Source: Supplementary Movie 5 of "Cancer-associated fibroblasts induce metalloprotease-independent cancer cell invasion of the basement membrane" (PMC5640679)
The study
The authors culture human colon cancer cells on one side of a decellularised mouse mesentery, used as a model basement membrane, and patient-derived cancer-associated fibroblasts (CAFs) in collagen I on the other side, to test whether and how fibroblasts affect passage of cancer cells through the membrane.

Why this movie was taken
It is the side (y/z) view of live co-culture at early time points. Green: HCT116 cancer cells expressing cytoplasmic GFP. Red: CAFs from patient 1 labelled with a vital dye. Blue: mesentery, seen by reflected light. Single panel, two-photon stacks with 1 µm z steps, recorded every 15 min. No drug is mentioned. Imaging is said to start after 2 days of co-culture and last 67 h, but the printed clock runs from 0 to 42 h, closer to the 45 h given for a companion y/z movie begun at 5 days, so the culture age is not fully certain. No scale bar is visible in the frames shown.

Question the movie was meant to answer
How do the cancer cells, the CAFs and the mesentery behave relative to one another over time, and where are the two cell types located?

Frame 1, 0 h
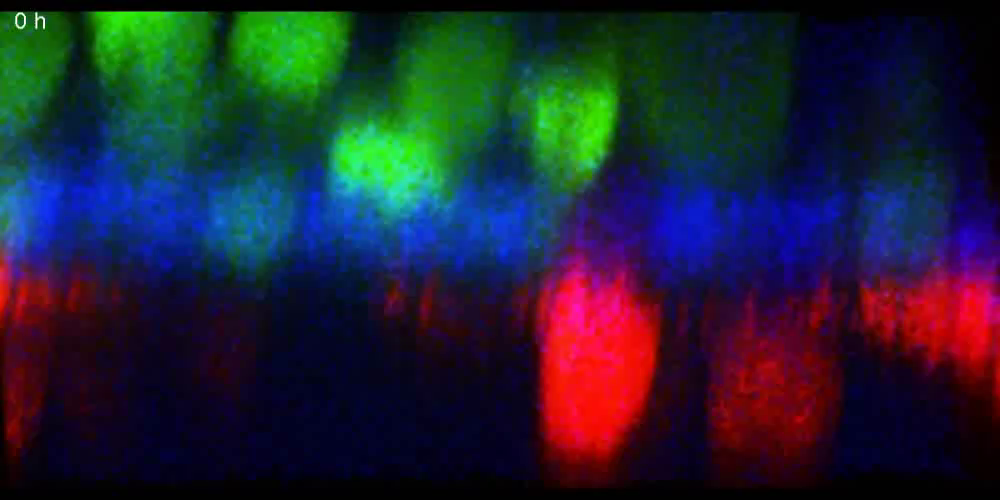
This culture rebuilds the boundary a carcinoma must cross to become invasive. HCT116 colon cancer cells expressing cytoplasmic GFP occupy one face of a decellularised mesentery, and dye-labelled CAFs occupy the collagen I side. In native tissue, basement membrane is a dense laminin and collagen IV sheet with pores too small for a cell body, so crossing generally requires proteolysis, force that stretches or opens the matrix, or an existing gap. CAFs could supply proteases, contractile pulling or soluble signals that make the cancer cells more invasive; the movie can show where the cells and matrix move, but not directly which molecules act.

At the start the two populations are still largely segregated. The cancer cells sit above the mesentery, and one is pressed against it, its GFP overlapping the upper part of the matrix. Fainter GFP elsewhere within the band could be early entry, but axial blur prevents a firm call. No cancer cell is clearly beyond the membrane. CAFs already contact the opposite face: a large one abuts it, and thinner patches along the underside are probably spread cells or processes. Above the large CAF the reflection is weaker, possibly a thinned or remodelled site, though local orientation of the matrix could also reduce reflection.

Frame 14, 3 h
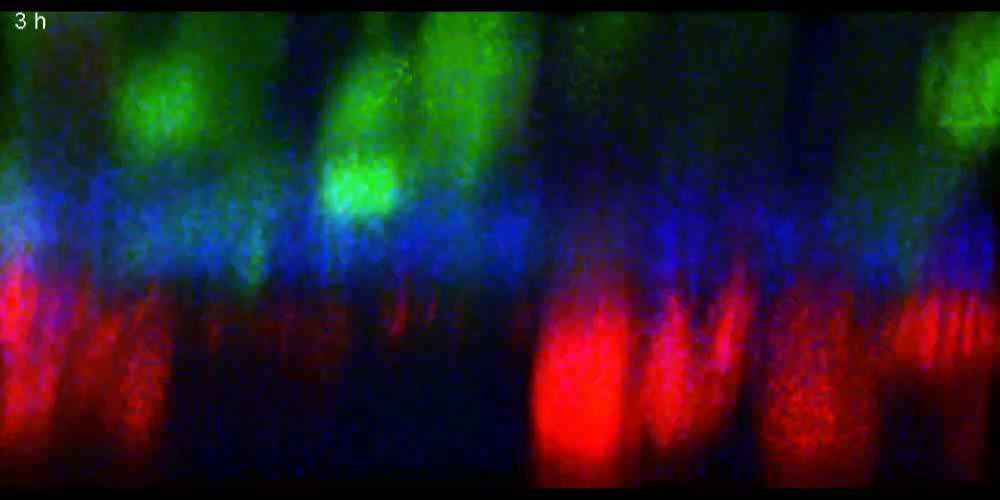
The CAFs are the more restless population along the membrane, repeatedly extending and repositioning against its underside while the cancer cells stay on their own side. The large CAF holds its place, but its neighbour brightens over about 2 h and then dims as two slender, upright processes or cells appear between them, their tips reaching the lower edge of the matrix. More CAF material also gathers at the far left. Much of this is probably cells migrating through the section, since dye content should not rise and fall so quickly. Such protrusions could probe, pull on or digest matrix; none is seen crossing.

The pressed cancer cell changes shape but remains lodged at the upper face, showing contact without passage. The cancer cell above the large CAF leaves the section. The faint GFP within the mesentery persists and narrows to a streak near its lower edge, making a cell or process in the matrix more plausible. Reflection weakens beside the large CAF, consistent with remodelling or tilting of the sheet.

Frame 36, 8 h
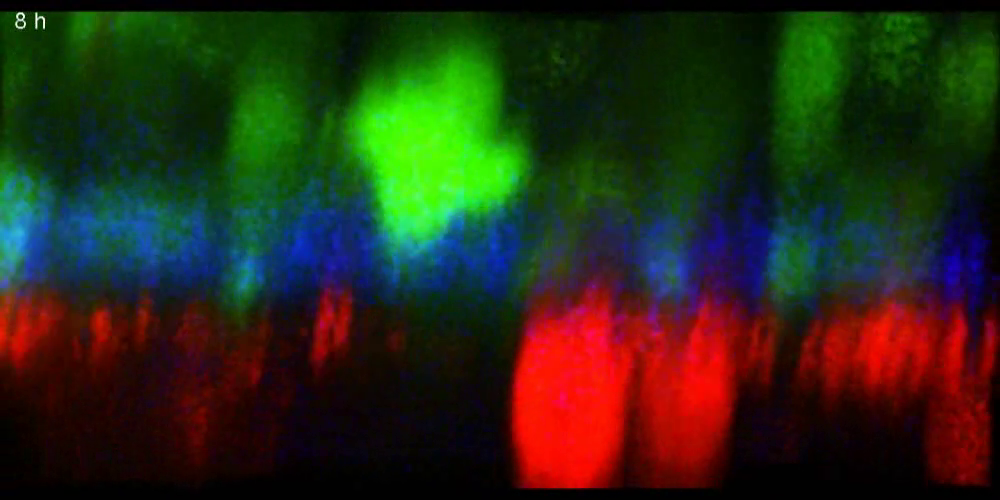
The cancer cells now probe the mesentery as actively as the CAFs do, which revises my earlier picture of CAFs as the more restless population. Near the previously pressed cell, a bright HCT116 cell lies mostly above the matrix at 5 h, then sends a tapered extension nearly to its lower edge by 7 h. By 8 h the extension has shortened and the cell is broader and lobed, so this looks like a reversible protrusion rather than passage. Actin-driven pushing into a weak spot or existing gap is a plausible cause.

Other GFP bodies appear within the mesentery: one at the far right at 4 h that fades by 6 h, and another beside the paired CAFs from 7 h. The older streak also persists, strengthening the case for entry. The faint GFP beneath could be axial blur, so no crossing is established.

The large CAFs stay on their side; one pushes a short process into the lower matrix around 5–6 h, then loses it. The cancer cell's deep extension forms away from the large CAFs, so direct contact with them is not evident there.

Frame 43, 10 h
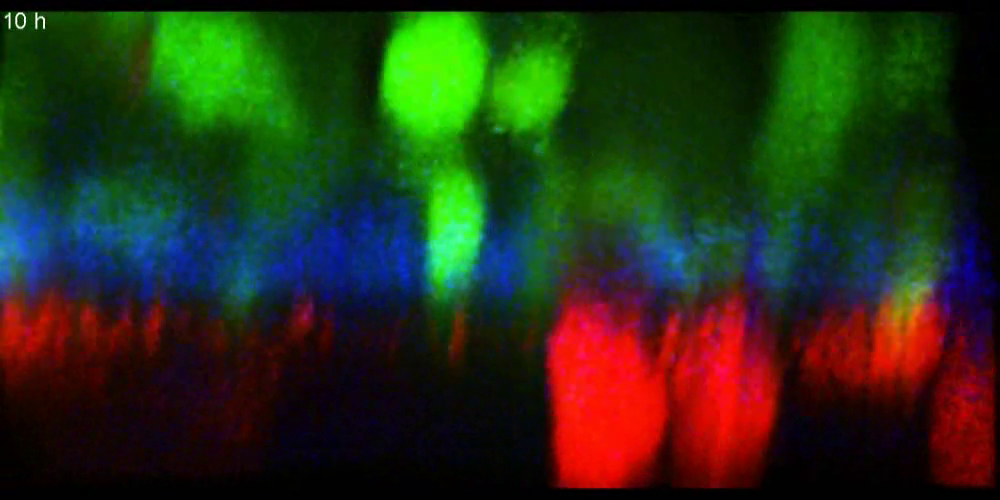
HCT116 cells now push substantial cytoplasm into the mesentery, going beyond the brief probing seen before. The lobed cell narrows to a point and, shortly before or around 9 h, extends a thin process almost to the matrix's lower edge. The tip then swells into a foot joined by a narrow neck, and by 10 h a thick GFP body spans most of the mesentery. A thin leading process that widens after a tight spot is typical of cells squeezing through a narrow opening, probably driven by actin pushing and cytoplasmic flow. Without a nuclear marker, I can't tell whether this is a whole cell or a process still linked to the rounded cells above by the faint GFP bridge. The second rounded cell could have divided off or moved into the section.

The large CAFs remain below, not directly under this body; only a thin CAF streak lies beneath it. At the far right, GFP now overlaps a CAF that brightened there first, suggesting contact or a possible exit site. Axial blur leaves full crossing unproven.

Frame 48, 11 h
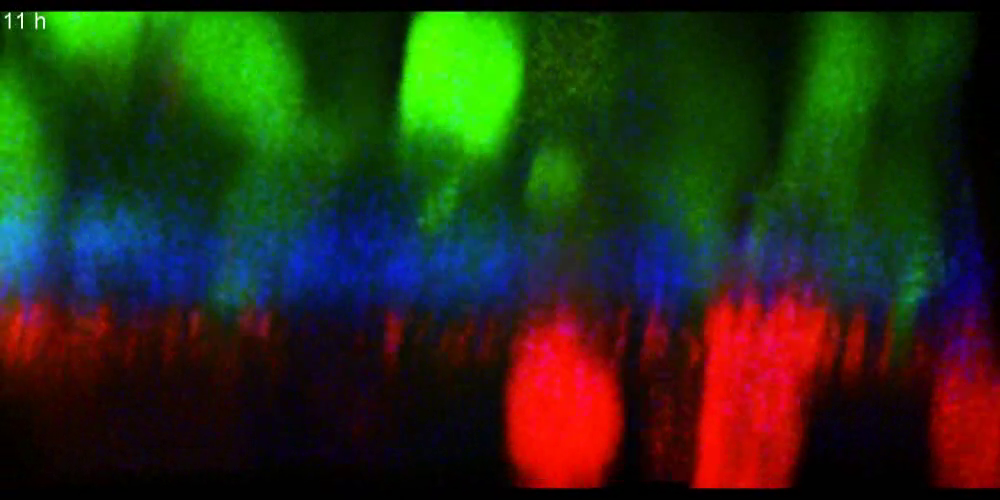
The HCT116 cell withdraws its invasion attempt: its thick GFP extension shortens and thins steadily over about an hour, leaving a faint tail near the mesentery's upper face. Meanwhile the two rounded bodies above coalesce into one bright cell. This favours a reversible process and a lobe of the same cell over a whole cell in transit or a division, though some material may have left the section. Probably actomyosin contraction pulled the cytoplasm back after the bulky cell body failed to follow. Reflection is continuous where the extension had been, so no lasting hole is evident.

The paired CAFs separate. One rounds and its top draws back slightly from the matrix, while the other shifts toward the far-right CAF and broadens its contact with the underside. Such repositioning could redistribute traction, but no matrix displacement clearly follows it.

At the far right, the GFP streak remains as the overlapping CAF signal fades, and its thin tip briefly reaches among the CAF processes. This is now the strongest candidate for exit, by a process rather than a cell body.

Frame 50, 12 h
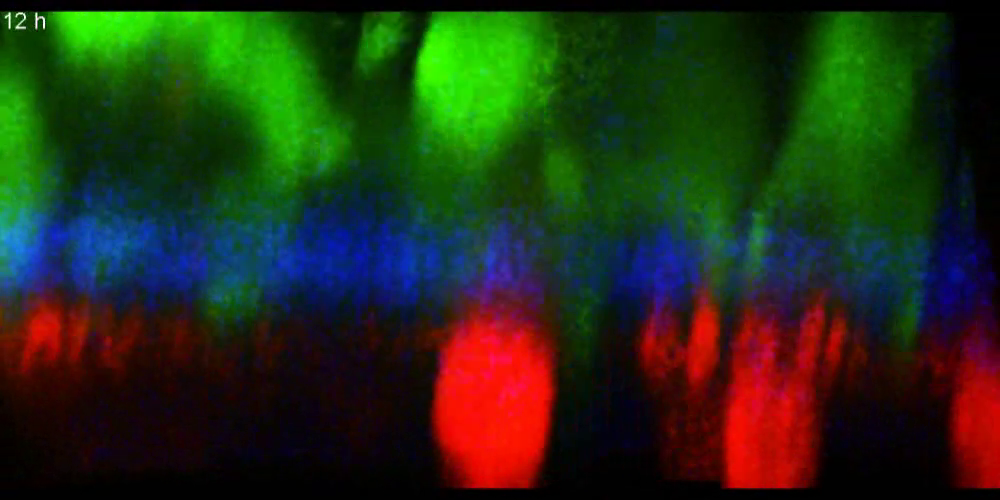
The large CAF slides sideways along the underside of the mesentery, away from its former partner, covering more than half its own width in the final 15 min step after holding its place. The low-reflection site it had been sitting under stays put. This makes a real thin or tilted patch of matrix more likely than a shadow cast by the CAF. The mesentery's reflection pattern does not jump in that step, so a sideways shift of the section is an unlikely cause, although one CAF could have replaced another in the plane. In the vacated space, faint HCT116 GFP now runs down through that patch and past its lower edge, beneath the small GFP body, which has itself elongated. A cancer-cell process may be using a weak site the CAF left behind, but its lateness and dimness leave room for blur.

The other CAF's broad contact breaks into slender fingers, probably traction or probing processes replacing a wide front. A thin GFP streak lies in the matrix above it. The far-right GFP tip still reaches the CAF side, so that contact persists. The retracted cancer cell's tail is no longer distinct. No cell body has crossed.

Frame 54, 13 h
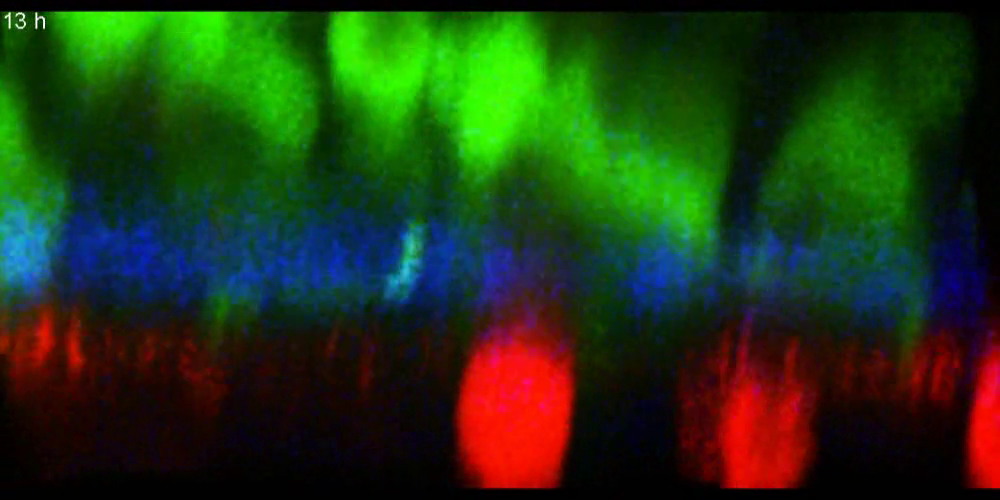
HCT116 cells push back into the mesentery beside the large CAF, within the same stretch of strongly reflecting matrix that the withdrawn extension had occupied at 8–11 h. This hints that the region has become easier to enter, or that the same parent keeps probing beneath itself. A GFP body appears in the upper matrix within one 15 min step, swells and reaches deeper by the next, then collapses to a slanted streak spanning most of the sheet. Such quick filling and emptying suggests cytoplasm pushed through a narrow path and partly withdrawn, though a process moving through the section would look similar. Only dim GFP links it to the cells above, so its parent is uncertain. Strong reflection persists along it, giving no sign of a wide hole.

Right of the large CAF, a cancer cell brightens and slants down onto the upper face, possibly spreading there. The large CAF drifts partway back under the space it vacated, where GFP below the sheet is now barely distinct, weakening the suggestion of passage there. The neighbouring CAF's fingers dim and shorten. No cancer cell body has crossed.

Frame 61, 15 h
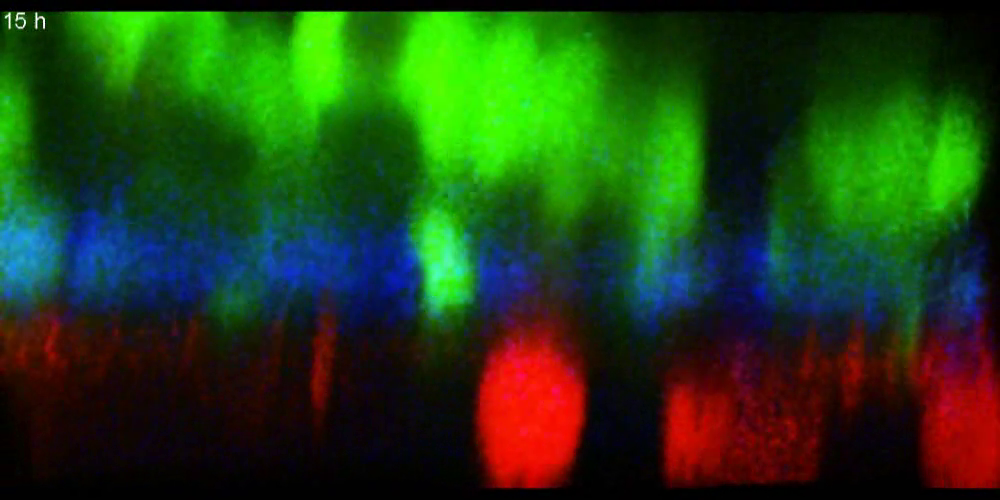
An HCT116 cell now holds a substantial body of cytoplasm inside the mesentery, so the collapse I described at 13 h was only a pause. The thin streak refills within 15 min, first widening more at its base than its top, then becoming a column and finally a compact body reaching the lower matrix edge. Widening beyond a narrow neck suggests cytoplasm flowing through a tight path. Around 14 h, the bright cells above extend down to its top, suggesting a parent, though the bridge dims by 15 h. Without a nuclear marker, whole-cell entry remains unproven, and no body has clearly left the sheet.

The large CAF stays beside, rather than beneath, the body. A slender CAF process sharpens on the opposite side, so local CAF pulling is possible, but it appears after refilling began. Meanwhile, the slanting cancer cell stands upright and pushes GFP into the upper matrix. The neighbouring CAF broadens toward the large one, and the far-right GFP tip persists.

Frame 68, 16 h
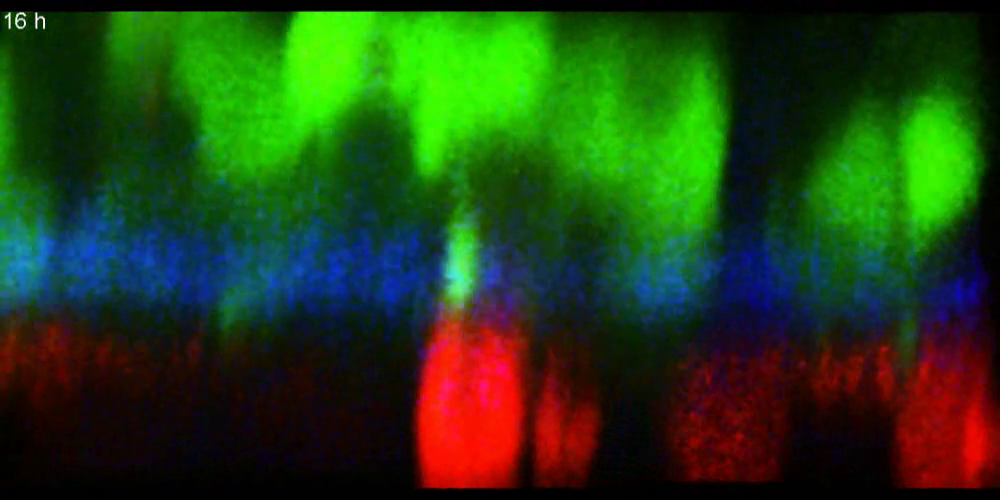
The large CAF migrates along the underside of the mesentery until it sits beneath the invading HCT116 process, covering about two-thirds of its own width in 90 min. The cancer process moves first: over about an hour it shifts toward the CAF by a third of a CAF width, its base leading, and a thin CAF strand briefly approaches it. Then both move back together. As the CAF arrives, the GFP body spreads diffusely, splits into a main column and a faint satellite, then loses the satellite and narrows. One CAF shoulder peaks beneath that column by about 16 h, so the two populations now meet, or nearly meet, at the lower matrix edge. Attraction, adhesion or CAF traction could align them, but the timing can't separate these. The process travels sideways while the matrix pattern around it stays still, so the cell isn't confined to one fixed pore. The column ends thinner, so CAF arrival brings no immediate crossing.

The weak-reflection patch stays where it was as the CAF leaves it, again arguing against a shadow. Part of the neighbouring CAF separates and follows. Over the patch, another cancer cell briefly extends downward and retracts. The far-right GFP streak persists; no cell body has crossed.

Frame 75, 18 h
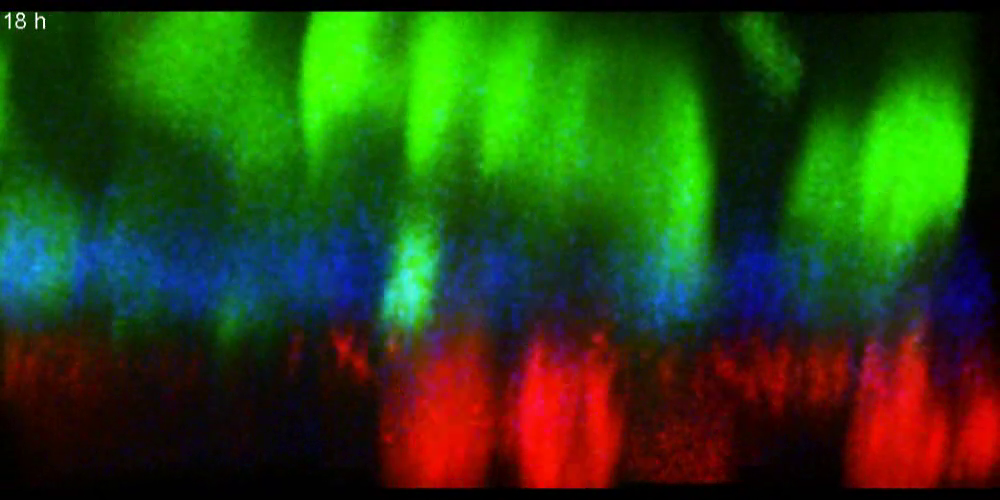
The HCT116 process refills after about an hour of further thinning, so CAF contact at the lower edge didn't end this invasion attempt. It narrows to a faint thread around 17 h, then brightens and widens, its base swelling until a slanted body spans most of the mesentery by 18 h. This second refilling supports a reused path with cytoplasm pumped in and withdrawn, though cell movement through the section could contribute.

The process and the large CAF shift the same way, the process somewhat further, so its base ends at the CAF's shoulder. Shared adhesion or traction could explain this. Slender CAF processes appear beside the base only once refilling is under way, and the large CAF then dims. A neighbouring CAF brightens abruptly and stays beneath the weak-reflection patch.

Nearby, the upright cancer cell pushes GFP deeper into the matrix. The far-right GFP tip becomes indistinct as the CAF there brightens, so that exit candidate weakens through retraction or masking. No cancer cell body has clearly crossed.

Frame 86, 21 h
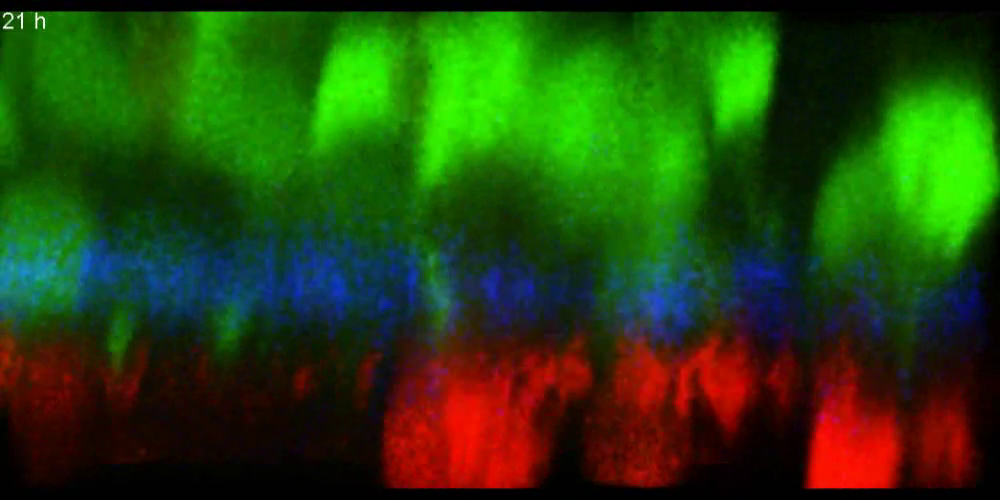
The HCT116 process drains its last refill, partly refills from above, then withdraws almost completely through the mesentery. It thins by about 19 h, when GFP in the lower matrix has dropped to less than a third. Within one step it then becomes a wedge, as full as before near the upper face but only about 60% as full below. The wedge empties from its lower end first over the next 1–2 h, leaving a faint thread at 21 h. A wide top above a thin tip fits cytoplasm held back by a path too tight for the bulk of the cell. The dimming CAF lies beneath the process throughout, and its bright neighbour slides up to overlap it. Contact therefore accompanies both refill and retraction, and leads to no passage.

Farther left, the old GFP spike persists at the lower matrix edge and a second one emerges beside it. This new spike sharpens near 19 h and reaches among thin CAF processes, away from the large CAFs, making it a good candidate for exit by a process. At the far right, faint GFP reappears as the CAF shifts aside, so masking now seems likelier than the retraction I considered at 18 h.

The bright cell there pushes a foot onto the upper face, then partly withdraws it; the upright cell also withdraws. No cancer cell body has clearly crossed.

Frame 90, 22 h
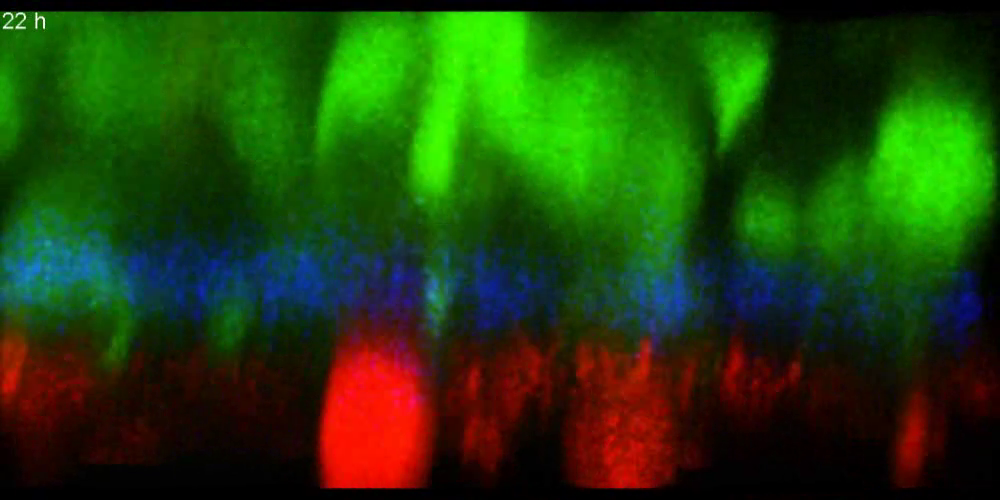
The HCT116 cell begins a weak refill of the same stretch of mesentery, and it does so as the CAF beneath moves aside. The thread thins further early in the hour and stays faint until near the end. In the last step it brightens down to the lower matrix edge, while a bright cancer cell directly above extends a blunt column toward it. The thread holds only about a fifth of the GFP the lower matrix held at 18 h. That alignment makes this cell the likely parent, probably pushing cytoplasm back toward a site it keeps probing, though only dim GFP joins them.

Below, the bright CAF half fades while its dim partner brightens, shifts left and becomes a compact body beside the thread. Either one CAF moved or the two exchanged places in the section. Its dye overlaps the lower matrix, suggesting close contact, but blur could do this.

To the right, a small GFP body grows at the upper face below a tapering cancer cell, perhaps as a linked lobe. The far-right bright CAF shrinks away, leaving a slim CAF beneath the persistent GFP streak. The two left spikes remain. No cell body has crossed.

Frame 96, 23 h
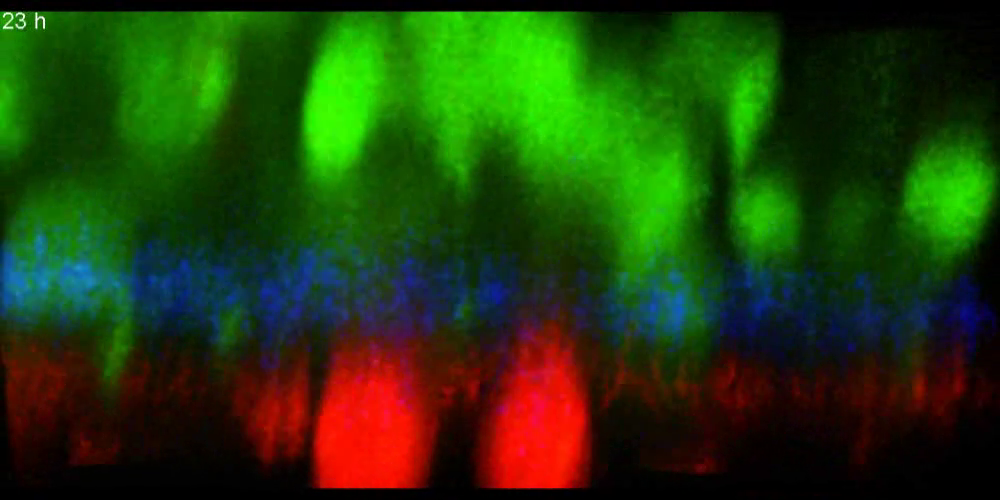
The HCT116 cell aborts its weak refill of the mesentery before the process can widen into a body. The thread first dims, then refills as a narrow streak with a continuous GFP link to the cell above, strengthening my case for that cell as parent. In the last step it collapses to a trace near the lower edge, leaving a short spur on the parent. Rapid withdrawal is plausible, but several cells change in that step, so a section shift could contribute.

Meanwhile the broad, dim CAF gives way to a compact, bright one that moves toward the thread, its top against the lower matrix beneath the weak-reflection patch. The site now lies between two large CAFs, yet passage doesn't follow.

To the right, a cancer cell pushes GFP down into the matrix, and faint GFP appears below it among CAF processes, a new but weak exit candidate. The leftmost spike lengthens into the CAF layer. No cell body has crossed.

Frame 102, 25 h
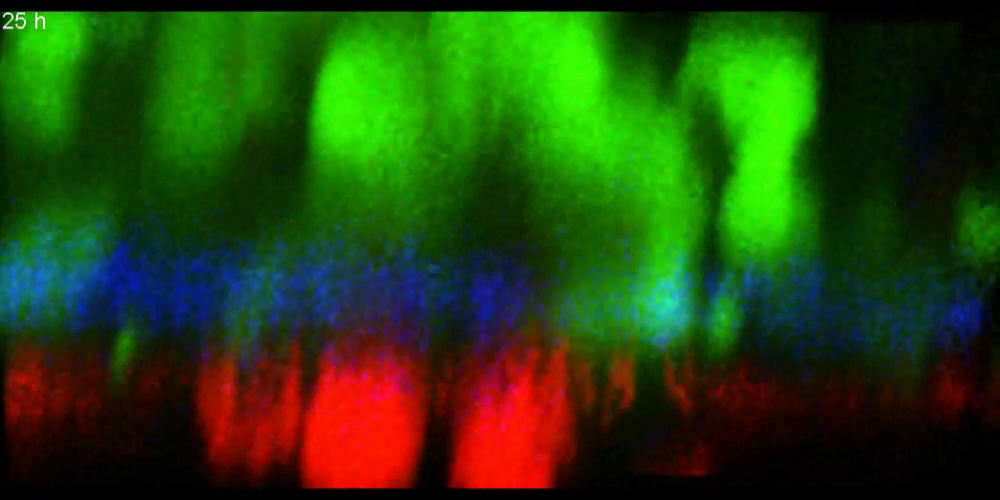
An HCT116 cell to the right of the paired CAFs now makes the main invasion attempt, while the older path between those CAFs holds only a brief, faint streak and never refills. Around 24 h the cell drives GFP into the mesentery as a bright foot near its lower edge, joined to the cell above by a continuous arched column. By 25 h the foot spreads leftward and a small GFP body stands apart on its other side, probably a lobe following a second gap, though a neighbouring process is possible. Reflection persists at the foot, so local opening is not evident.

Slender CAF fingers sharpen below the foot after it starts forming, so they may respond to it or pull on the matrix. The large CAF itself shifts away, toward its partner.

Next to the foot, the tapering cell thickens into its lower body, supporting the linked-lobe interpretation from 22 h. The leftmost spike shortens from above but keeps its tip on the CAF side. The far-right cancer cell leaves the section. No cell body has clearly crossed.

